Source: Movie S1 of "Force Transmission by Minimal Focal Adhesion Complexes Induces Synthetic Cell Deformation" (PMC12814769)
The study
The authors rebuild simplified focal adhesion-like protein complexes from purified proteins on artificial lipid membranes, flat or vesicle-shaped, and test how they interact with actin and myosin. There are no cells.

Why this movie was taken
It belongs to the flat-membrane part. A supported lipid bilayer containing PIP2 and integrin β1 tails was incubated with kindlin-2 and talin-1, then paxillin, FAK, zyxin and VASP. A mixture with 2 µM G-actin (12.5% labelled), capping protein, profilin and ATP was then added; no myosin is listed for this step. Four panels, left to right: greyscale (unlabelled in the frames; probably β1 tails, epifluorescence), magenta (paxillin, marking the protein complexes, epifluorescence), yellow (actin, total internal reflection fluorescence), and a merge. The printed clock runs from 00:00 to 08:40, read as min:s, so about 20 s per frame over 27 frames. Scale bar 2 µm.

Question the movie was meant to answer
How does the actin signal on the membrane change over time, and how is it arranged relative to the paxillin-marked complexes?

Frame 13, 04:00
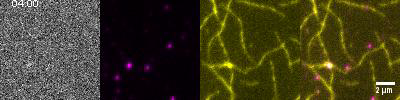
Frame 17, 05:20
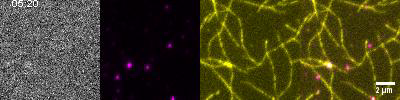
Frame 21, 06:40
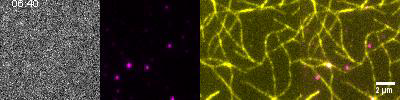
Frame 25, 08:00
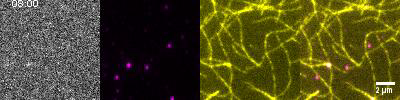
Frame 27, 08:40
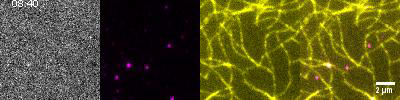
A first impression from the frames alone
A merged filament appears to break or unzip and then join a different partner, without myosin or a listed severing protein. Seen: the side strand that grew from a node on an older filament merges with the long filament at 05:40 and looks continuous with it through 07:20. At 07:40 a dim gap opens just before the junction. By 08:00 the strand has bowed away and runs toward the short neighbouring strand, leaving a short stub on the long filament. At 08:20 and 08:40 it follows the new path. This revises Note 5, which said the two filaments stay joined. Inference: the stub favours a break followed by re-alignment of the freed part, whereas unzipping should leave no stub. Established: bent actin filaments can break, and illumination can sever labelled actin. A severing step would create new ends and be a second source of filaments in a mixture meant to contain only nucleation and growth.

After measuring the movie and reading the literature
Apparent filament break is a second filament growing
In the one event examined, what looked like an actin filament snapping and joining a new partner is better explained by a neighbouring filament end growing up to the old filament and along it at about the published speed, while the old filament stays in place at least until the second-last frame.

The first reader saw a merged actin filament appear to break and join a new partner. This is one event in one movie. What cannot be settled comes first: the last frame (08:40) does not show whether the old strand survives, because the two filaments lie 2-3 pixels apart. A simulated break equals its fitted signal in 2 to 6 of 60 draws. The event cannot be tested in the other movies.

The first part of the observation holds. A side strand meets the long filament between frames 17 and 18, a short strand with a free end lies below it, and a stub remains at the junction.

The claimed break at 07:40-08:00 does not hold. The dim stretch is present in every frame since the strand formed. In frames 24, 25 and 26 the strand's middle is still detected: a simulated break gives as much signal in only 1, 0 and 0 of 60 draws. At 08:00 the old strand lies within a pixel of its earlier path while the lengthened short strand is visible beside it. One broken and rotated piece could not be in both places.

What changes is the short strand. Its end stays put in 7 of 7 frames, then lengthens by 7.5 pixels in 20 s, or 2.4 µm/min; the paper gives 2.6. Signal along the shared stretch then rises in the lower half at 08:20 and higher up at 08:40, while a reference filament does not brighten. At 08:40 a second ridge stands beside the old strand. This is the refutation the first reader asked for: a separate filament grew beside the original.

Some measurements go the other way. The middle of the old strand loses about half its signal before the event, more than a reference filament does. The average of the shared stretch at 08:20 is within its earlier range, so the rise there is local. A stricter fit finds almost nothing in the last frame. The search for other breaks was insensitive, finding 1 of 3 planted gaps.

Polymerization as the cause of the lengthening is inferred from speed, not shown; an end settling onto the membrane is less likely but open. The paper reports growth, connection and speed for this field, and no break. A related membrane study states that filaments stayed intact without myosin. One small lead remains, a filament end that paused for two minutes with capping protein present and then lengthened; it is a single case with unknown polarity. The severing claim should be dropped.

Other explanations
(a) Break at 07:40-08:00 and rejoining, the first reader's view (about 3%). For: dim stretch, stub, new path. Against: simulated breaks match the observed amplitude in 1/60, 0/60 and 0/60 draws for f24-26; coexistence at 08:00; shared signal rises.
(b) The old strand breaks only at 08:40, after the new contact (about 5%). For: weak amplitude at f27, which a simulated break equals in 2-6 of 60 draws. Against: a separate peak at (35,42). Last frame, so it cannot be closed.
(c) Unzipping without a break (about 1%). Against: stub and junction stay in place.
(d) An end already present settles onto the membrane and does not grow (about 3%). For: stationary end for 2 min, then sudden appearance. Against: further advance in the next frames at about polymerization speed. Needs raw TIRF data at a faster rate.
(e) Lift-off or uneven labelling as the cause of the dim stretch: compatible with the best explanation, needs no break.
(f) Drift, saturation or splicing: not the cause.

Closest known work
PMC12814769 (source, opened): nearest; same field, filaments grow and connect at 2.6 µm/min. Same: speed and connection. Left over: only this single event's detail and its 2-min pause.
PMC3545444 (opened, passages): membrane-bound actin in TIRF fragments with myosin and stays intact without it (stated, data not shown). Agrees with no break here; no growth there.
PMC4543927 (opened, passages): growing filaments bundle when VASP is combined with lamellipodin; 50 nM VASP alone in 100 mM KCl does not bundle. Similar run-alongside behaviour, different partner.
PMC10326068 (abstract only): capping protein arrests barbed ends and its removal lets growth resume (twinfilin, formin). Relevant only to the paused end.
Nothing is left as new in the severing claim.

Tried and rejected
Drift and saturation did not explain the change. A global multi-strand fit had degenerate end segments, so only its trend was used. Integrated stub intensity in f25-27 was discarded because its background window overlapped the new filament. The fixed-position fit gave 5.6 at f27 and the position-adaptive fit 23; simulation shows f27 is undecided. Null segments in the fixed fit were mostly 0-8, with 13-29 where they touched another strand. An earlier by-eye speed of 2.3 µm over 60 s was replaced by the half-height tip, which has one clean step. Ridge-loss search: first threshold too strict, second recovered 1 of 3 planted gaps. No paxillin spot lies at the short strand's end or the meeting point; the nearest, marginal, is at (45,30).

